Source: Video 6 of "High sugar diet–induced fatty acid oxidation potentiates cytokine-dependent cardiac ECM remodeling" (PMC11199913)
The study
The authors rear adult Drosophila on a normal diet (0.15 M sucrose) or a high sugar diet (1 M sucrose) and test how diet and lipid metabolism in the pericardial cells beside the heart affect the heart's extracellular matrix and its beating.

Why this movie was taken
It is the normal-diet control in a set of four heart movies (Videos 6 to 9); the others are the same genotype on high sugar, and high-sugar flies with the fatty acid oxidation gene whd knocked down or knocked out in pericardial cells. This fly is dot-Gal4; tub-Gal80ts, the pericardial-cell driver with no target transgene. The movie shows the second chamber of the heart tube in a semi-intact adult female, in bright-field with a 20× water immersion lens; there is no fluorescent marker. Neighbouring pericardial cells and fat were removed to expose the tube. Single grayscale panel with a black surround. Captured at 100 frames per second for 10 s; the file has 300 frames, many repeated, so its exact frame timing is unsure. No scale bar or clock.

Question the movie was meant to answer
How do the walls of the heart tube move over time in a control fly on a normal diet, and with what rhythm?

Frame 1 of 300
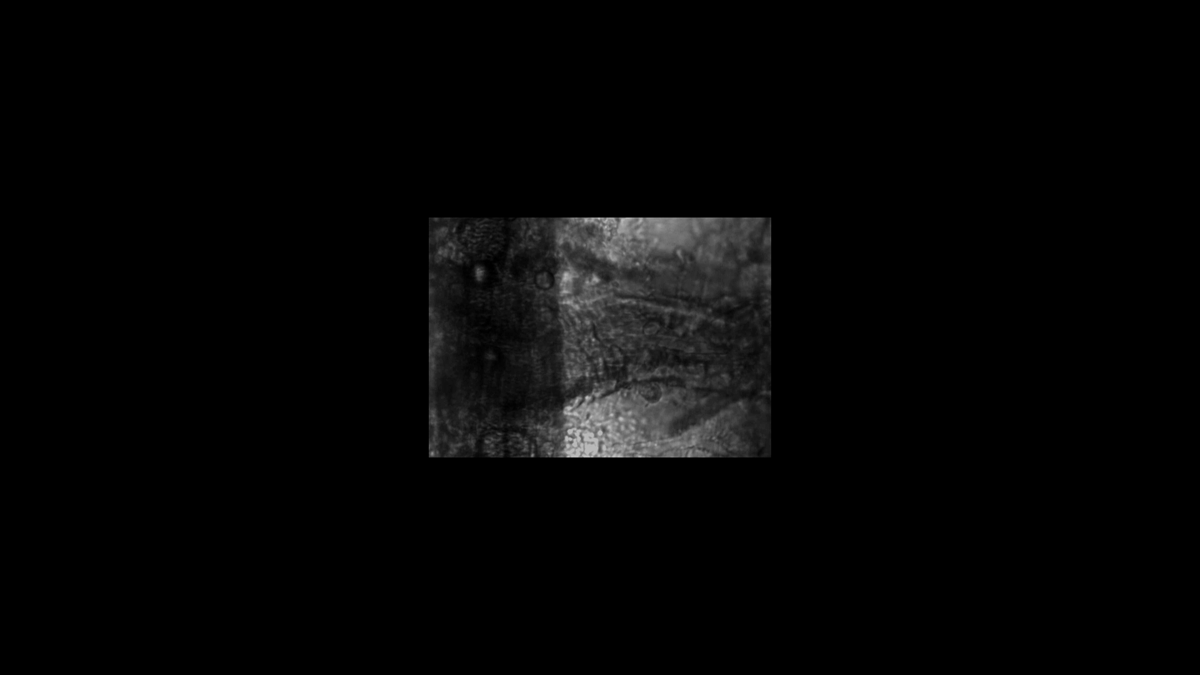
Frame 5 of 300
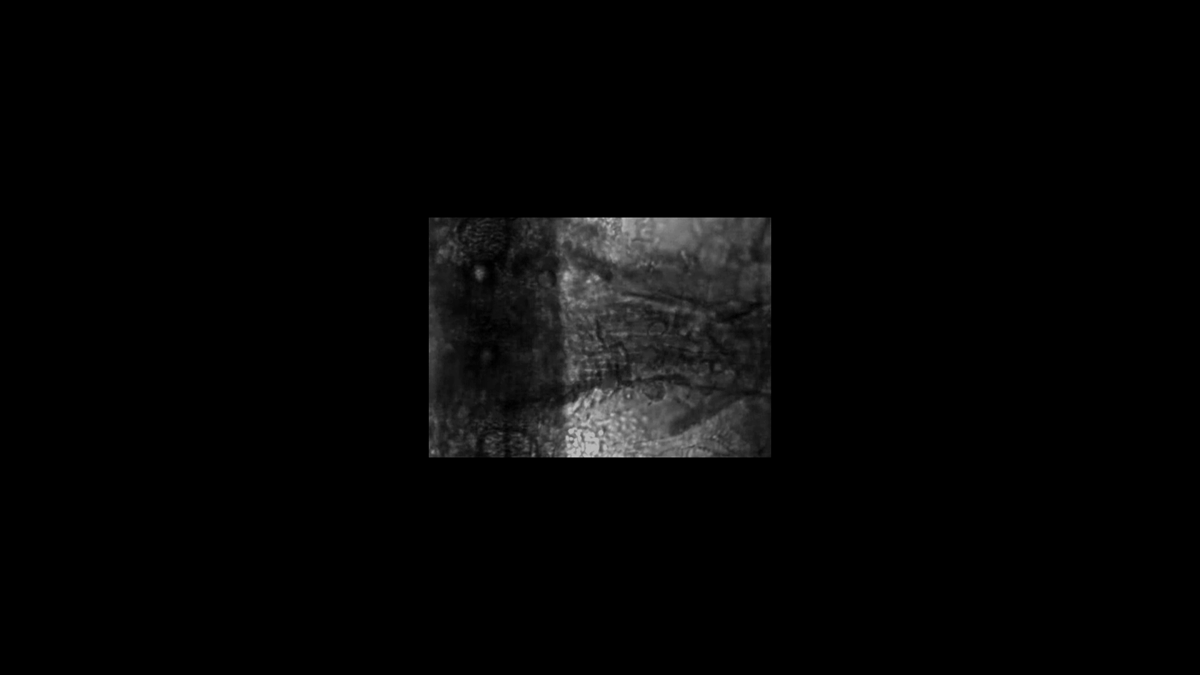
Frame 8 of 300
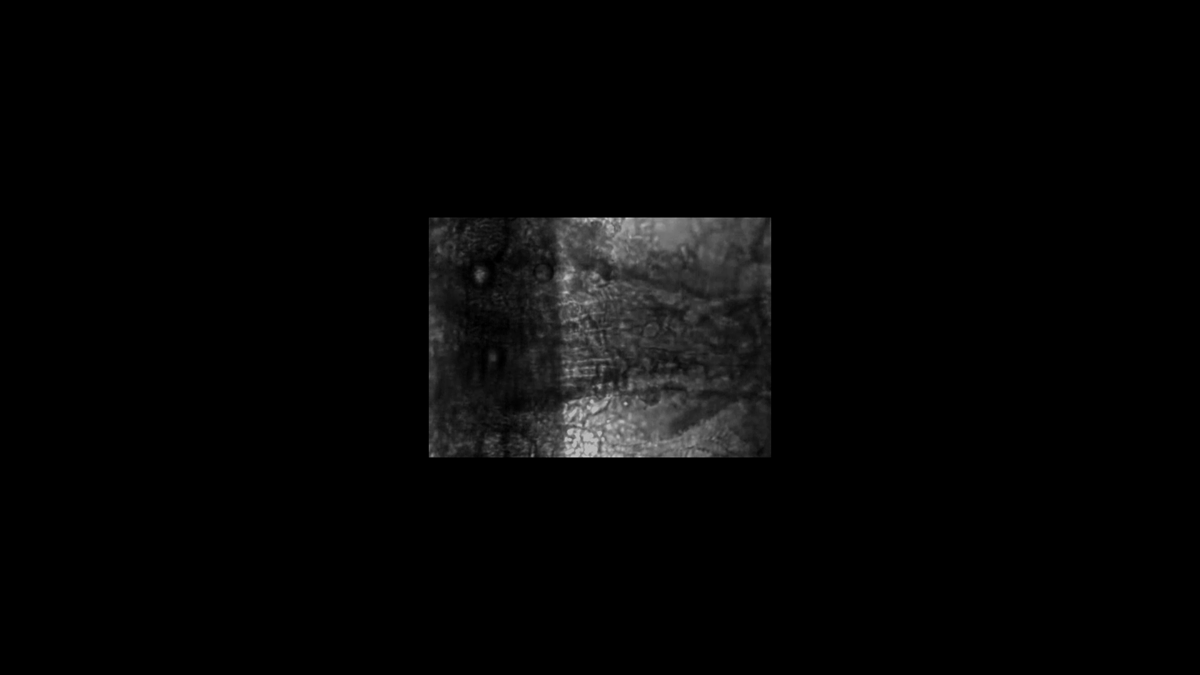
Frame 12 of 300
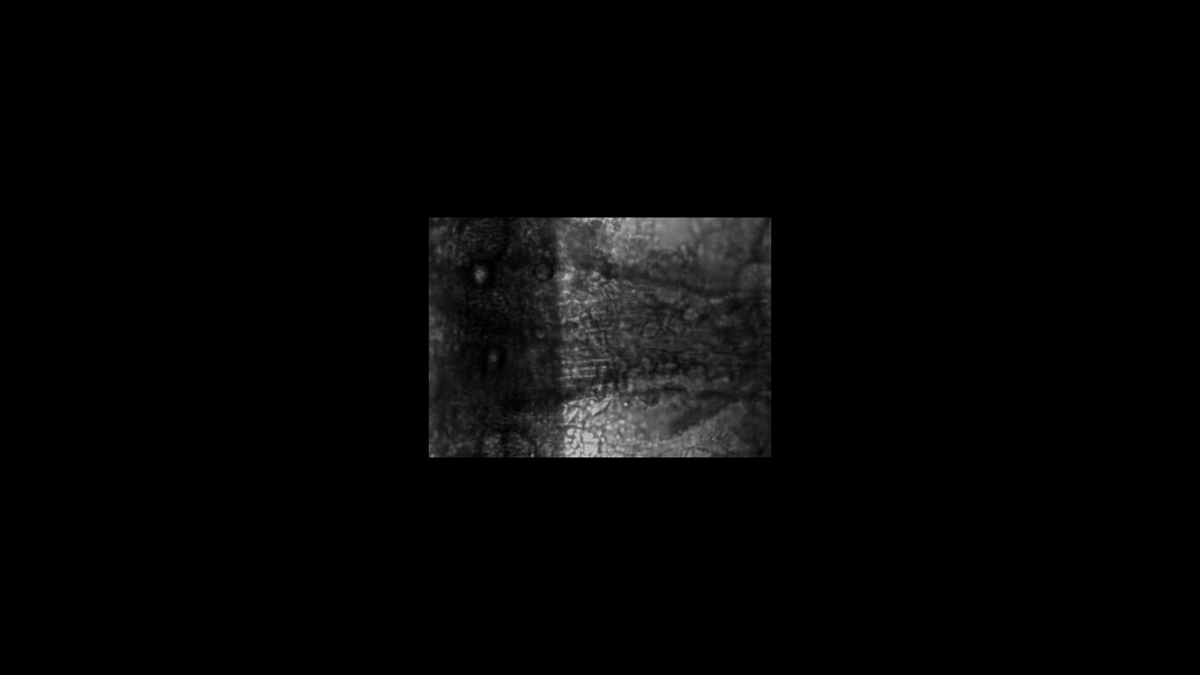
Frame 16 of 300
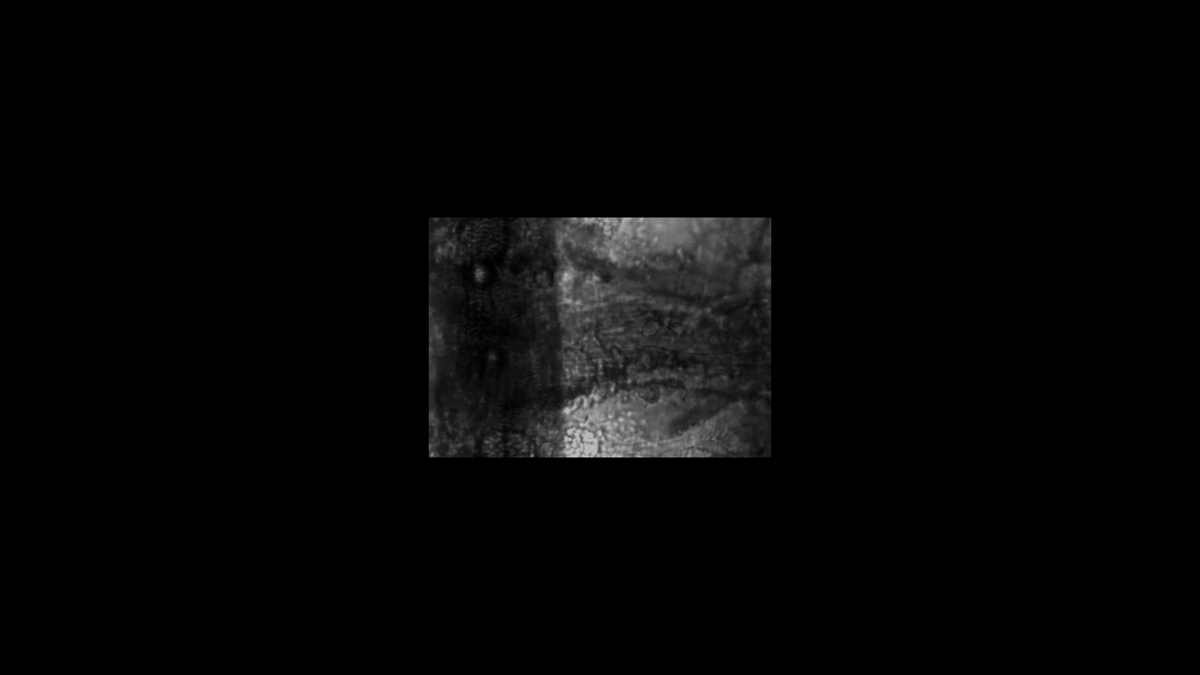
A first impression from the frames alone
A lengthwise pull on the heart runs at its own, slower pace and slips through every phase of the local beat. Seen: the presumed nucleus and rounded body slide together toward the narrower end, farthest near frames 4, 20, 37, 53, 69, 86 and 104, about 16 to 17 frames apart, while the walls contract every 14 to 15 frames. The same excursion therefore moves from late systole (frame 20) through early opening (52), early diastole (70) and mid-diastole (86) to just before contraction (104). Repeated or dropped frames cannot create this slip, because both motions are read from the same frames. Known: the fly heart is myogenic, and pacemaking can arise at more than one end. Inference: a second oscillator, such as a dissociated neighbouring chamber (like a partial conduction block), the ventral longitudinal muscle or another abdominal muscle, tugs on this chamber. The still flanking fat argues against movement of the whole body wall. If a neighbouring chamber is uncoupled in a control fly, one-chamber beat measures would miss it.

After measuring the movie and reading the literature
A second rhythm tugs one control fly's heart
In one normal-diet control fly, the narrow end of the heart chamber is pulled lengthwise every 16.4 movie frames while its walls beat every 14.9 frames, so two drifting rhythms share one piece of heart; what does the pulling is unknown.

The fly heart is a muscular tube usually scored by watching its two walls at one place. In this normal-diet control the walls beat regularly, every 14.85 file frames, in line with the paper's regular M-mode and control period near 0.5 s. A second motion is present in this fly, in 1 of the 5 movies I analysed. Tissue at the narrower end, including a rounded body stuck to the wall, slides lengthwise and returns every 16.40 frames, and passes through all phases of the local beat about twice.

The separation is clean. The same body moves lengthwise at the slow period and crosswise at the beat period. The wall beat explains 1% of its lengthwise variance, the slow rhythm 90%, other periods at most 8%. Both are read from the same frames, so frame handling cannot create the slip. The slow motion is near zero in the lower flank and left half, against stage motion. The flanks are not still, as the reader said: they move about 2 pixels, but with the local beat.

Do the rhythms interact? I tested this against 400 simulated uncoupled pairs. Local-beat intervals depend on where the slide falls (R2 0.55, p 0.007). The reverse influence is significant by half-rise timing (p 0.007) but not by peak timing (p 0.08). So the slide probably shifts the beat slightly; mutual coupling is only suggestive. It rests on two slips in one fly, and common rate drift could mimic it.

What pulls is untested. An adjoining chamber out of step fits the heart-like rate and a known fault: in myotonic dystrophy models, anterior and posterior segments beat at different rates through partial conduction block. The ventral longitudinal muscle fits the nearly pure lengthwise motion and the apparent shortening in view between x = 276 and 312. Against a chamber in view, walls near the right edge follow the local beat. A gut or body-wall source outside the frame is not excluded.

Of four other movies, V1, V3 and V8 show a single rhythm; V7 is too irregular to decide. This is a property of one preparation, possibly dissection injury. The source-paper passages, Figs 7 and S4, and the keyword-searched review history do not report it. Asynchronous fly hearts are already known, so this is a new case of a known kind: its setting in a nominal control and its invisibility to wall-only scoring are what remain. The best test is calcium imaging of the whole heart and ventral muscle at full frame rate, then a cut beyond the narrow end.

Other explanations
1. Repeated or dropped frames, or aliasing: about 2%. Both motions are read from the same object in the same frames; no exact duplicates.
2. Stage, perfusion or whole-preparation motion: about 3%. Slow component is near zero in the lower flank and left half.
3. Leakage from a single beat: about 2%. The wall beat explains 1% of lengthwise variance.
4. Gut, ovary or body-wall contraction out of view pulling an adhesion: about 10-15%, not excluded; it overlaps the two-oscillator account but would not be cardiac.
5. Dissection injury as the cause of an uncoupled chamber: not testable here; compatible with (a).

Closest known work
PMC6908436 (opened at keyword passages), nearest: cardiac Mbl knockdown or Bru-3 overexpression gives 'asynchronous heartbeat (anterior and posterior heart segments beating at different rates)', which it attributes to partial conduction block, citing Birse et al. 2010 (not opened). stj overexpression does the same. Same: two heart parts at different rates in semi-intact-type recordings. Different: those are disease genotypes; here a normal-diet driver control, seen as a lengthwise tug inside one chamber. Wild-type calcium waves there align with contraction along the tube.
PMC8623483 (opened at keyword passages): review of the same result; describes the ventral longitudinal muscle as a striated layer separated from the heart by a basal lamina.
PMC10744189 (opened at keyword passages): ventral longitudinal muscle thought to be modified skeletal muscle; no independent rhythm in the passages read.
PMC6121077 (abstract only): mosquito heart alternates direction, not two rhythms at once.
Left as new: a slipping second rhythm in one nominal control, readable as a lengthwise slide, with a probable small effect on local beat timing. Searches cover titles and abstracts only.

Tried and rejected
Nucleus template tracking (lost in systole). TV-L1 flow (timed out), replaced by Lucas-Kanade flow. Raw whole-frame registration mixes both rhythms. Near the right edge flow is unreliable, so diastolic template matching was used. My first claim of mutual coupling was narrowed: the slide's amplitude varies with local phase (4.4-6.7 px), which can bias half-rise times, and the peak-time test was not significant. A slow-rhythm chamber in view was sought by eye at x = 300 and 332 and not found. Anterior-posterior direction could not be fixed.

